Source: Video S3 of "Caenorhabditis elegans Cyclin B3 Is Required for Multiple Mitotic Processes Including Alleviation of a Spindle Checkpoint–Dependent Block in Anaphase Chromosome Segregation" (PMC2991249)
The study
The authors deplete CYB-3 by feeding worms bacteria that express double-stranded RNA, film fertilised oocytes and one-cell embryos, and compare them with controls to test what this cyclin does in early cell divisions.

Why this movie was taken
It is the control for the description of pronuclei and centrosomes in the one-cell embryo. The mother (strain TH32) was fed bacteria carrying the L4440 RNAi control vector. The embryo expresses GFP::histone H2B (chromosomes) and GFP::γ-tubulin (centrosomes), so both appear in the same green channel. Single panel, live spinning-disk confocal, embryo on an agarose pad; anterior is to the left according to the figure that uses stills from this movie. Z-sections were 1 µm; whether each frame is one plane or a projection is not stated (a label reads Z = 38.00). Frames are about 30 s apart; the printed clock runs from about 1 s to 1442 s (about 24 min). No scale bar.

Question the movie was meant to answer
In a control embryo, how do the position and appearance of the pronuclei, their chromosomes and the centrosomes change over time?

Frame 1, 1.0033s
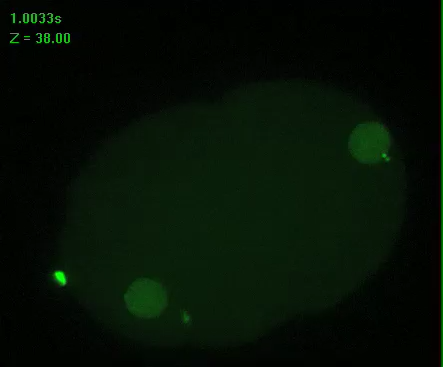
This is a one-cell *C. elegans* embryo after fertilisation, with the maternal and paternal genomes still in separate pronuclei at opposite ends. Meiosis leaves the oocyte pronucleus near the anterior, while sperm bring the paternal DNA and the centrioles, which recruit maternal γ-tubulin to build centrosomes. Normally, microtubules from these centrosomes and dynein bring the pronuclei together, the chromosomes condense, and the centrosomes mature and set up the first spindle. Cyclin–CDK complexes drive this programme, and the study asks what CYB-3 contributes. This vector-fed control supplies the normal sequence.

The embryo is now in interphase or very early prophase, before pronuclear migration. Histone H2B fills both round pronuclei almost evenly, so the chromatin is still decondensed, and their similar size suggests that both have already imported material and swollen. Two tiny γ-tubulin points sit side by side on the posterior pronucleus, identifying it as paternal; the centrosomes have duplicated but barely separated, and carry little pericentriolar material. The compact, intense chromatin at the anterior edge is most likely a polar body, and the fainter body beside the maternal pronucleus may be the other. Shallow indentations on opposite sides of the embryo could be cortical contraction, perhaps an early pseudocleavage furrow.

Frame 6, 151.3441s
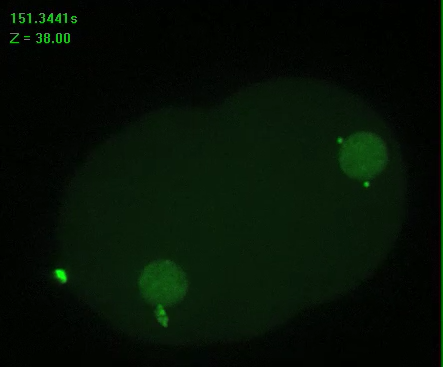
The paternal centrosomes have separated around their pronucleus, an early step toward a bipolar spindle. One γ-tubulin focus travels across the pronuclear face and reaches its anterior-facing side by about 121 s, while its partner remains nearer the original site; they now lie on well-separated flanks. In other work on this embryo, nuclear-envelope dynein and actomyosin cortical flow pull the centrosomes apart through their microtubules. Both foci look slightly larger, suggesting early γ-tubulin recruitment.

Both pronuclei swell by roughly 20% in diameter, probably through continued nuclear import, and their H2B becomes finely granular, consistent with the onset of condensation. Between about 31 and 91 s the paternal pronucleus slides some 2 µm sideways along the posterior cortex (assuming a 50 µm embryo), so its centrosomes are already being repositioned with it. Both pronuclei start moving inward late in the interval, but remain far apart.

The indentation on one side deepens, supporting a pseudocleavage furrow. The probable second polar body shifts anteriorly to touch the maternal pronucleus, perhaps carried by anterior-directed cortical flow; its clearer, elongated chromatin may partly reflect a change in focus.

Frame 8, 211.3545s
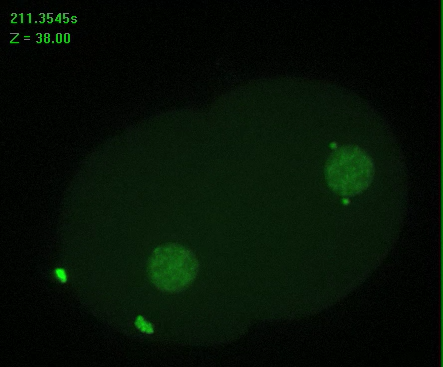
The pronuclei are now migrating toward each other, bringing the two genomes together before mitosis. Both move steadily inward by similar amounts, and together they close the gap by about three quarters of a pronuclear diameter. In other work, microtubules from the paternal centrosomes and dynein draw in the maternal pronucleus; cytoplasmic flow probably helps at this distance.

The centrosomes travel with the paternal pronucleus. They take up more nearly opposite positions, roughly across the line of approach, and their γ-tubulin foci enlarge, consistent with early maturation. H2B becomes coarser and patchier in both pronuclei, so condensation appears to be advancing in parallel, while swelling has nearly stopped.

Pseudocleavage strengthens: the furrow on the polar-body side becomes a distinct notch and shifts anteriorly. The probable second polar body leaves the maternal pronucleus and moves anteriorly near the cortex, consistent with cortical flow. Their earlier contact was therefore transient or only apparent, and the separation supports its identity.

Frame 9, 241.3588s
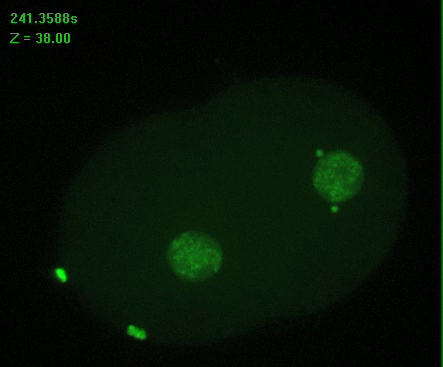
The maternal pronucleus is now accelerating toward the paternal one, moving about twice as far as its partner. The pair closes roughly 0.7 pronuclear diameters in 30 s, about as much as in the previous minute. In other work, dynein on the maternal nuclear envelope carries it toward the minus ends of centrosomal microtubules; probably more of these microtubules now reach it, so slow drift is giving way to fast, motor-driven transport. The paternal pronucleus and both centrosomes advance together, with the centrosomes still flanking the line of approach and their γ-tubulin foci little changed.

H2B gathers into coarser clumps in both pronuclei, leaving paler gaps between them, so prophase condensation is progressing before they meet. The large pale region in the maternal pronucleus may hold its nucleolus.

The pseudocleavage furrow is relaxing: the notch on the polar-body side loses about half its depth, while the opposite indentation broadens without clearly becoming shallower, suggesting that local actomyosin contraction is easing unevenly. The probable second polar body now lies against the anterior cortex.

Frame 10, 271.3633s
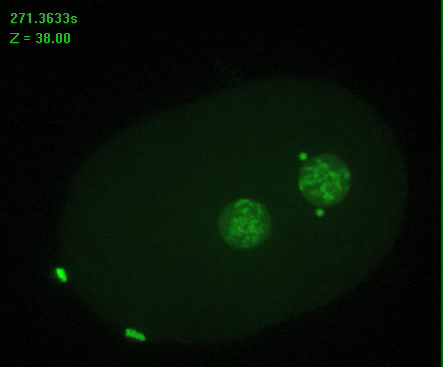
The maternal pronucleus is now in its fast run, which strengthens the case for microtubule motor transport. It travels just over one of its own diameters in 30 s, about four times as far as the paternal pronucleus, and heads almost straight for the region between the centrosomes. If the embryo is about 50 µm long, that is roughly 0.3 µm/s, within the range reported for dynein-driven migration. Under a diameter of cytoplasm now separates the two envelopes.

The paternal pronucleus and its centrosomes continue their slower anterior movement together. Both γ-tubulin foci look slightly brighter, consistent with continuing maturation.

H2B resolves into short, thick threads in the paternal pronucleus and coarser strands in the maternal one, so prophase chromosomes are forming before the pronuclei meet. The paternal threads look sharper, though focus may contribute.

The pseudocleavage furrow has almost gone, leaving a smooth outline, so cortical contraction has relaxed while the maternal pronucleus is moving fastest.

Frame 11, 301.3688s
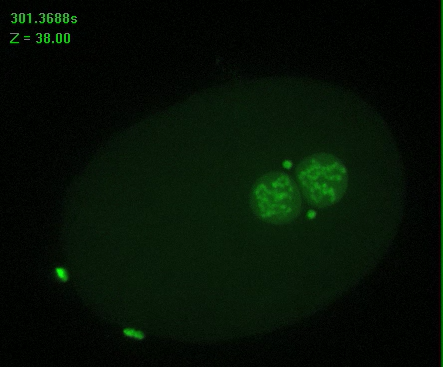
The pronuclei have met, ending the migration. The maternal pronucleus covers the last three quarters of a diameter or so and now lies against the paternal one in the posterior half, as normally occurs in this embryo. The facing sides look slightly flattened, but a thin dark line still separates them and diffuse H2B stays confined to each, so the genomes are adjacent, not mixed.

The paternal pronucleus barely moves, while both centrosomes shift toward its partner and settle at opposite ends of the groove between them. Dynein on both envelopes probably now pulls on each aster's microtubules, balancing the centrosomes between the two nuclei. This arrangement lets one future spindle capture both chromosome sets. The γ-tubulin foci are at most slightly larger.

Maternal H2B now forms distinct thick threads separated by clearer nucleoplasm, resembling the paternal set. The earlier paternal lead has largely disappeared, suggesting that both genomes are condensing under a shared cytoplasmic cell-cycle state, although focus could account for part of the difference.

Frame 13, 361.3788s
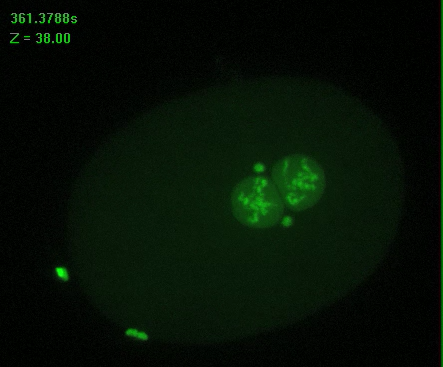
The joined pronuclei and their centrosomes now begin centration, the anterior movement that places the future spindle near the middle of the cell. In the first 30 s the unit hardly advances while the pronuclei press closer and the flattened interface between them lengthens. In the next 30 s all four structures move anteriorly together by about 0.4 pronuclear diameter, so the asters and nuclei behave as one coupled unit. In other work, dynein in the cytoplasm and at the cortex pulls on astral microtubules to centre it. The axis joining the centrosomes is still transverse, so rotation onto the long axis has not clearly begun.

γ-tubulin foci enlarge modestly, consistent with continued pericentriolar recruitment. H2B threads become thicker, fewer and better separated in both pronuclei, as expected of condensin-driven compaction in later prophase. Diffuse H2B remains inside sharp boundaries, so the envelopes still largely retain nuclear contents. The pseudocleavage furrow has gone.

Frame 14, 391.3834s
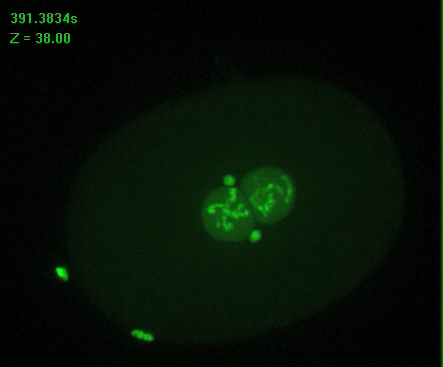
The nucleus-centrosome complex is now in its fast phase of centration, carrying the future spindle almost to the cell's middle. Both pronuclei and both centrosomes move anteriorly along the long axis by about 0.6 pronuclear diameter in 30 s, compared with 0.4 before. Assuming a 50 µm embryo, that is roughly 0.16 µm/s, slower than the maternal pronucleus's earlier run. Separation between the centrosomes is unchanged, supporting transport as one coupled unit. Dynein probably pulls along the longer anterior-reaching astral microtubules, with the net force falling as the asters become centred.

The centrosome axis remains almost perpendicular to the long axis, so centration is running well ahead of rotation here.

γ-tubulin foci enlarge slightly again, consistent with maturation. H2B resolves into more discrete, better-separated threads, including one curving along the paternal envelope, although rearrangement or focus may contribute. Diffuse H2B remains sharply bounded in both pronuclei, so the embryo is still in prophase, with no sign of envelope breakdown.

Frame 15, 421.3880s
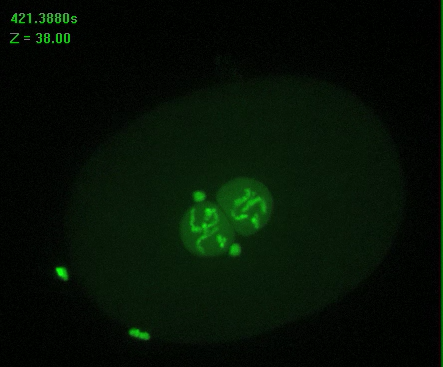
The nucleus-centrosome complex is finishing centration and has started to turn. Both pronuclei travel anteriorly by about 0.45 pronuclear diameter in 30 s, down from 0.6, and reach or slightly pass the cell's middle. Slowing near the centre fits the idea that pulling forces on the anterior and posterior astral microtubules are becoming balanced.

One centrosome moves about 40% farther anteriorly than the other, so the centrosome axis tips by roughly 10° toward the long axis, and the pronuclear pair turns the same way by a smaller amount. This is probably the onset of rotation: in other work, once one aster gains an anterior lead, dynein pulling amplifies the asymmetry. Most of the turn remains.

H2B resolves into smoother, more continuous rods in both pronuclei, consistent with further condensation, although chromosomes turning into the focal plane may contribute. The γ-tubulin foci are at most slightly larger. Diffuse H2B remains enclosed, and a dark line still separates the genomes, so the embryo is in late prophase before envelope breakdown.

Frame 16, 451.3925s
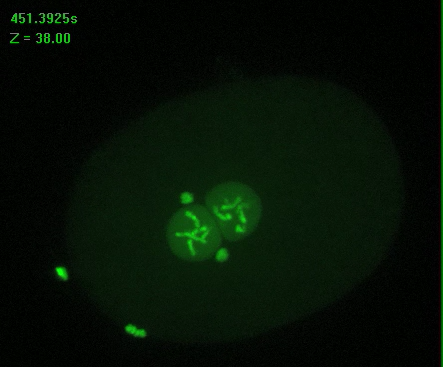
The nucleus-centrosome complex keeps drifting anteriorly, but more slowly, and rotation has stalled. Both pronuclei and centrosomes advance together by about 0.25 pronuclear diameter in 30 s, down from 0.45, leaving the pair slightly anterior of the cell's middle. The pull on anterior astral microtubules has therefore probably not yet been balanced by the posterior side, although the net force is falling.

The centrosome axis keeps its earlier tilt without turning further, so the previous tipping was either a brief rocking or a start that has paused; this weakens the idea that an anterior lead was already amplifying itself.

H2B now marks shorter, smoother and well-separated rods in both pronuclei, several probably single chromosomes of the haploid set of six, consistent with continued compaction, though some may lie out of focus. γ-tubulin foci are at most slightly larger. Diffuse H2B remains inside both envelopes, so the embryo is still in late prophase.

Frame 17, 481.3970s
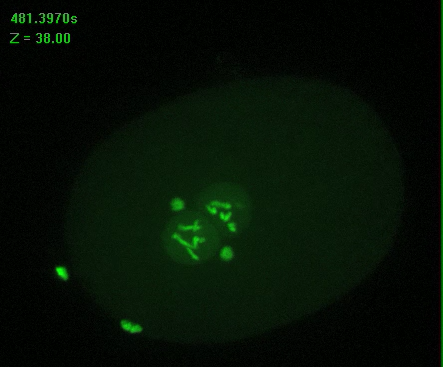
The pronuclear envelopes are becoming permeable, which marks entry into prometaphase. Diffuse H2B falls sharply in both pronuclei within 30 s, more in the paternal one, and their margins blur. The chromosomes and γ-tubulin foci stay bright, so bleaching or general focus loss is unlikely. Free histone is probably escaping as CDK1–cyclin B primes nuclear pores and PLK-1 helps dismantle them; in other work on this embryo, lamina remnants persist until anaphase onset (PMC10355831). A faint excess remains inside both, so mixing is incomplete.

Rotation resumes as centration nearly stops. One centrosome moves anteriorly and the other slightly posteriorly, turning their axis roughly 13° toward the long axis; the pronuclear pair turns by a similar amount, so they still rotate as one unit. The earlier tipping was therefore probably a paused start, not mere rocking.

Paternal chromosomes gather toward the maternal side, possibly pushed or captured by microtubules entering there, while maternal rods remain scattered. The genomes are still separate, with no metaphase plate. The γ-tubulin foci enlarge modestly.

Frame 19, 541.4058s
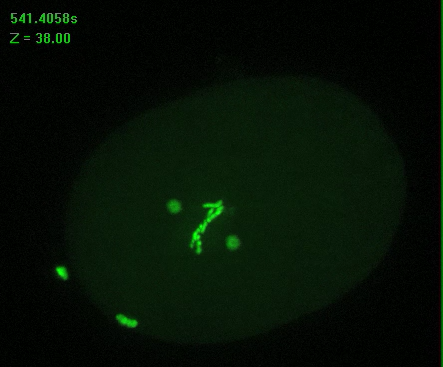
The spindle is assembling and gathering both parental chromosome sets onto one plate, so the embryo has passed through prometaphase and is close to metaphase. In the first 30 s the leftover diffuse H2B disappears from both pronuclei, completing the mixing with cytoplasm, but the chromosomes still form two loose groups. In the next 30 s they line up as one thin, bent band midway between the centrosomes and nearly perpendicular to the line joining them. Spindle microtubules have probably captured the chromosomes. *C. elegans* chromosomes are holocentric, with kinetochores along their length, so rods can lie lengthwise in the plate. Congression is incomplete: at the paternal end, one rod still points toward the anterior centrosome.

The centrosomes keep their spacing, so the spindle is not yet elongating. Their axis turns another 14° or so, faster late in the interval, but remains well off the long axis; rotation lags behind congression here. The γ-tubulin foci are at most slightly larger.

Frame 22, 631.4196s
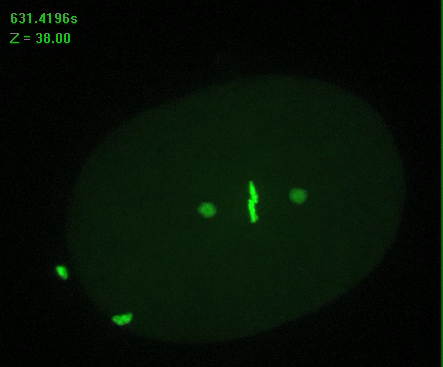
The spindle has reached metaphase and is being swung into line and pulled posteriorly, which sets up an unequal division. The stray rod joins the others within 30 s, and the chromosomes then tighten into a short, thin plate midway between the centrosomes, with no sister separation yet. A small step in the plate may mark the boundary between the parental sets.

Rotation accelerates (roughly 5°, 15°, then 20° per 30 s), leaving the axis about 10° off the cell's long axis. The centrosomes also separate by about a third, at first mainly because the posterior one moves while its partner nearly stays put. In the last 30 s both centrosomes and the plate shift posteriorly, the plate by about 5 µm (assuming a 50 µm embryo), from anterior of the middle to slightly beyond it. In other work, PAR polarity enriches GPR-1/2–LIN-5 at the posterior cortex, where dynein pulls harder on astral microtubules, which fits this lead. With the plate intact, the lengthening is before anaphase, though some could be a tilted spindle levelling out.

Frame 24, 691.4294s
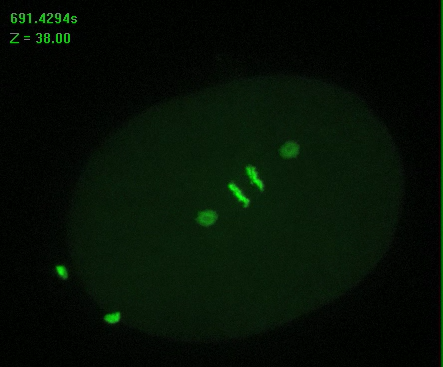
Sister chromatids have separated, so the embryo has entered anaphase. In the first 30 s the H2B plate stays single, shortens and loses its small step, while the whole spindle moves posteriorly by about 3% of embryo length. In the next 30 s it splits into two parallel sets about 3 µm apart (assuming a 50 µm embryo). Separase has probably cut cohesin after APC/C activation. The sets stay straight, as expected of holocentric chromosomes pulled along their length.

The spindle lengthens by about 12% as the sets part. They also lie slightly nearer their poles, though spindle tilt could contribute.

The posterior centrosome swings about 6 µm, mostly sideways, while its partner moves far less. The axis therefore passes the cell's long axis by roughly 15–20°. This overshoot is probably the start of anaphase rocking, driven by stronger posterior cortical dynein pulling.

γ-tubulin foci enlarge and become paler inside, suggesting that the pericentriolar material is spreading. No cleavage furrow is visible.

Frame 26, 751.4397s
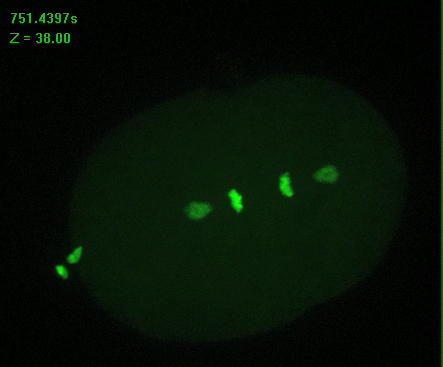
The spindle is elongating in anaphase B while the cortex starts cytokinesis. The distance between sister sets more than doubles, to about 7 µm assuming a 50 µm embryo. Each set stays about the same distance from its centrosome, so parting poles do most of the work. The posterior pole moves first, nearly alone; both then move apart, probably through cortical dynein. The spindle also swings back about 12° per 30 s to near, probably just past, the long axis, supporting rocking.

γ-tubulin foci stretch and pale, as if cortical forces are pulling apart weakening pericentriolar material. Chromatin sets shorten and thicken, though tilt may contribute.

Shallow indentations now flank the spindle midzone, posterior of the cell's middle, the likely onset of the cleavage furrow and an unequal division.

The probable second polar body travels about 10 µm along the anterior cortex, mostly across the long axis, until it lies beside the stationary outer one. It may be riding rotational cortical flow, which is strong at this stage in compressed embryos (PMC6803361).

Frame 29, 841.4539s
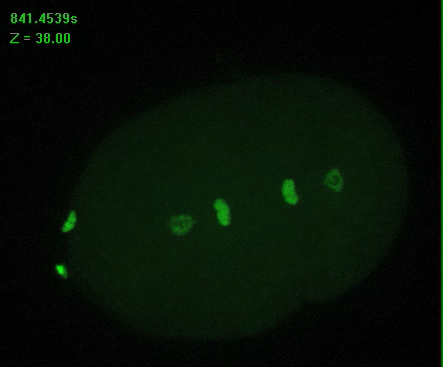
The embryo is leaving anaphase for telophase: its spindle is near full length and the sister sets are starting to decondense. The sets part from about 7 to 10 µm (assuming a 50 µm embryo), more slowly with each 30 s. The anterior pole now does most of the moving, while the spindle angle barely changes, so rocking has damped and cortical pulling is probably fading.

H2B masses become larger, paler and smoother, consistent with chromatin decondensing as CDK1 activity falls. γ-tubulin dims and spreads into hollow, patchy rings, as if pericentriolar material is dispersing outward from the centrioles, although the posterior pole's brief extra dimming is probably focus.

Cytokinesis advances little. A sharper notch forms on one side over the spindle midzone, but the opposite indentation deepens and then fades, so the furrow is shallow and uneven.

The probable second polar body keeps moving past the stationary outer one and ends about 7 µm from it, so their meeting was transient; the cortex or underlying cytoplasm may still be carrying it.

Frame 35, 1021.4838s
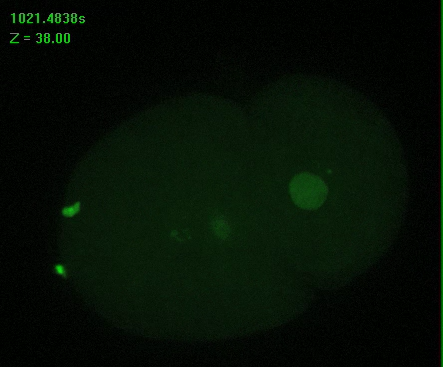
The embryo is exiting mitosis and dividing unequally, and the posterior daughter (P1) now has an interphase-like nucleus. By 901 s the furrow bites in from both sides, and the notches are deepest around 961-991 s, separating a larger anterior lobe (AB) from a smaller P1. Actomyosin ring constriction probably drives it, but without a membrane marker I cannot tell when abscission finishes.

H2B masses pale and lose their edges, then the P1 nucleus rounds up with even H2B, reaching about 5.2 µm across (assuming a 50 µm embryo). A rebuilt envelope with active import probably explains this growth, but not all of it: P1's total H2B falls to about a quarter at 931-961 s and then recovers, while the anterior nucleus and centrosome vanish and faintly return. A change of depth in the cell most likely explains these dips, so the speed of P1's swelling is uncertain and there is no evidence that AB lags. The mobile polar body also appears about 3 µm inside the anterior edge at 961-991 s and back beside it by 1021 s, perhaps for the same reason.

The posterior γ-tubulin ring expands, breaks into scattered specks by 961 s, and leaves a small point near the P1 nucleus, probably the centrioles. This supports outward pericentriolar disassembly, probably aided by cortical pulling and phosphatase activity (PMC5829501).

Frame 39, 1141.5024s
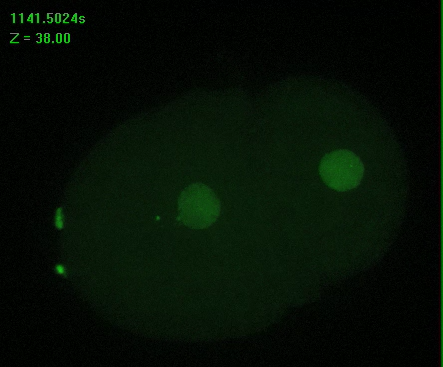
The two daughter cells are resetting into interphase: their nuclei rebuild and re-centre while the centrosomes separate for the next division. H2B is even in both nuclei. The AB nucleus comes back into view and matches P1's, each about 6 µm across (assuming a 50 µm embryo), which supports focus as the reason it vanished. P1's nucleus widens by only about 12%, more slowly with time, but its total H2B rises by roughly three quarters, so import is probably still filling it, though focus may contribute.

The nuclei move about 7 µm farther apart, each toward its centrosome. Dynein on the new envelopes probably draws them along astral microtubules.

In AB, the hollow γ-tubulin shell breaks into specks and gives way to two small points about 2.5 µm apart by 1111 s, one ending at the nuclear edge. These are probably centriole pairs that have disengaged, each carrying little pericentriolar material. P1's single point reaches and overlies its nucleus; its partner may be out of focus.

The furrow notches stay deep until about 1111 s and are shallower in the last frame, perhaps as cortical tension eases and the daughters press together, but one frame cannot show a lasting change.

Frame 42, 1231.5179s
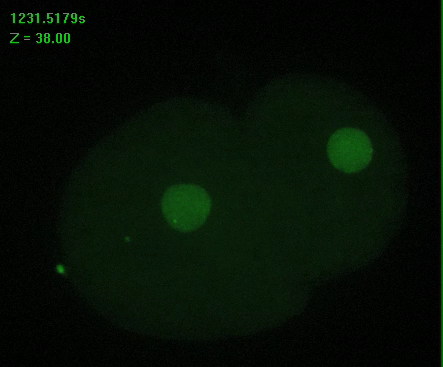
The daughters are in early interphase, and AB's duplicated centrosomes keep separating toward opposite sides of its next spindle. Their two small γ-tubulin points part steadily from about 3 to 7 µm (assuming a 50 µm embryo). One stays over the nucleus, while the other moves anteriorly until it lies about 6 µm from the nuclear edge. Dynein probably holds the first on the envelope while cortical pulling or flow draws the other away. P1's specks appear at different places on its nucleus, too intermittently to track as a pair.

AB's nucleus swells by about 10% in diameter and gains H2B signal, consistent with continued import, though focus may contribute; P1's grows by about 5%. H2B stays even, so condensation has not restarted. AB's nucleus drifts about 2 µm anteriorly, and P1's shifts about 3 µm, as much posteriorly as sideways.

The notches at the AB–P1 boundary deepen again, so the earlier flattening was transient rather than lasting relaxation; cortical tension may have risen. The mobile polar body disappears by 1171 s, probably out of the imaged depth.

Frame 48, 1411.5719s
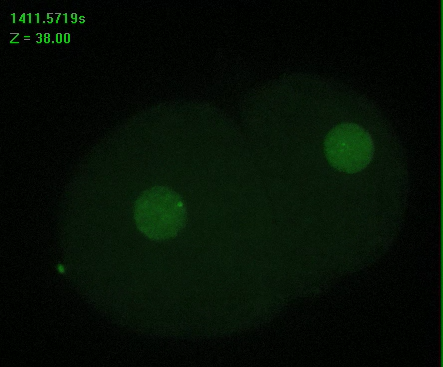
AB's nucleus moves in between its two centrosomes, setting up the arrangement its next spindle will need. The nucleus travels about 3-4 µm anteriorly (assuming a 50 µm embryo), mostly by 1291 s, then nearly stops. The anterior γ-tubulin point moves much less, so the nucleus closes most of the gap until the point touches its edge by 1321 s. The other point barely shifts at first, so the nucleus slides past it; after 1321 s the point itself moves about 2 µm to the posterior-facing edge. Their spacing stays roughly 6-7 µm while both can be seen, so separation has largely paused. Dynein on the envelope is probably drawing the nucleus onto the asters and the asters round its surface.

The posterior point becomes somewhat brighter, perhaps early γ-tubulin recruitment, though focus may contribute; its partner is lost by 1381 s, probably out of focus.

Both nuclei swell by a little under 10%, consistent with import, although total H2B stays nearly level. Their H2B is at most faintly granular, so condensation has not clearly begun. One notch between the cells narrows while the opposite one flattens, suggesting that the daughters are pressing together again.

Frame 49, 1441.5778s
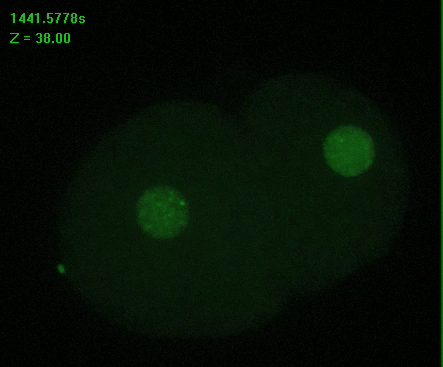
AB is probably entering prophase ahead of P1. Within 30 s its H2B changes from nearly even to a field of small bright clumps separated by paler gaps, while P1's nucleus stays almost uniform. This resembles the start of condensation in the pronuclei, so AB's chromatin has probably begun compacting as CDK1–cyclin activity rises. A focus shift could sharpen the texture, but AB's outline hardly changes. In other work, AB divides about two minutes before P1, owing to more of the mitotic regulators PLK-1 and CDC-25 in AB and stronger checkpoint delay in P1; this difference fits that, but a single frame cannot establish it.

AB's nucleus shifts only about 0.4 µm, and its posterior-facing γ-tubulin point stays at the nuclear edge, suggesting that they remain coupled. The point does not enlarge, so centrosome maturation is not yet evident. Both nuclei keep nearly the same size and sharp boundaries, so their envelopes are probably intact.

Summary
The one-cell embryo uses its centrosomes to unite two genomes, build one spindle and divide unequally, while a cytoplasmic cell-cycle state coordinates the nuclei. At 1 s the H2B-filled pronuclei lay at opposite ends, with paired centrosomes on the paternal one. The centrosomes separated by 151 s, and the chromosomes condensed during migration. The maternal pronucleus made a fast run, probably driven by dynein, and met its partner at 301 s. The joined complex moved to the middle by 421–451 s. Diffuse H2B fell sharply by 481 s, showing that the envelopes had become permeable. Chromosomes aligned by about 541–631 s, and sisters separated by 691 s. The spindle, displaced posteriorly, elongated to about 841 s while γ-tubulin opened into rings; these scattered by about 961 s at the posterior pole and later in AB. The furrow first indented at about 751 s and was deepest near 961–991 s, forming a larger AB and smaller P1, and their nuclei had swollen with even H2B by 1141 s. By 1441 s AB chromatin was clumping, suggesting early prophase before P1.

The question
The movie answers this clearly through the first mitosis. Pronuclei begin at opposite ends with even H2B (1 s), meet in the posterior half with threads formed in both (301 s), then centre and partly rotate, containing distinct rods as their envelopes become permeable (481 s). Centrosomes begin as adjacent points, move to opposite ends of the pronuclear groove, enlarge as γ-tubulin accumulates, and become hollow at the separating poles (841 s). Later behaviour is only partly answered, because nuclei and daughter centrosomes leave focus after about 931 s. Without microtubule, envelope or membrane markers, the forces, exact envelope breakdown and abscission are inferred. One control embryo cannot show normal variation or CYB-3's role.

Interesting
1. Centration outpaced rotation: the centrosome axis was still about 65° off the long axis at 481 s and 10° off at 631 s, before a 20° overshoot. Another control (Video S5) was about 33° off near envelope breakdown, so lateness varies. Late cortical pulling may suffice: dynactin mutants with poor early rotation still align before anaphase, and rotation is also affected by GPR-1/2 depletion (PMC5552355). I am confident of the timing, not the cause, since mounting pressure could delay rotation. Film uncompressed embryos, with and without GPR-1/2 depletion.

2. One AB centrosome lay about 6 µm from its nucleus at 1231 s, until the nucleus moved to it by about 1321 s. The nucleus–centrosome link may loosen and be re-established. Confidence is moderate, because focus varied. Use 3D imaging with envelope and microtubule markers, and weaken ZYG-12 or dynein after the first division.

3. The probable second polar body travelled about 10 µm along the anterior cortex during anaphase, mostly across the long axis, then left the outer one. It may report rotational cortical flow, which other work finds is mainly induced by compression (PMC6803361). The movement is clear, but its cause is uncertain. Track it alongside labelled cortical myosin in compressed and uncompressed embryos, and perturb myosin acutely.

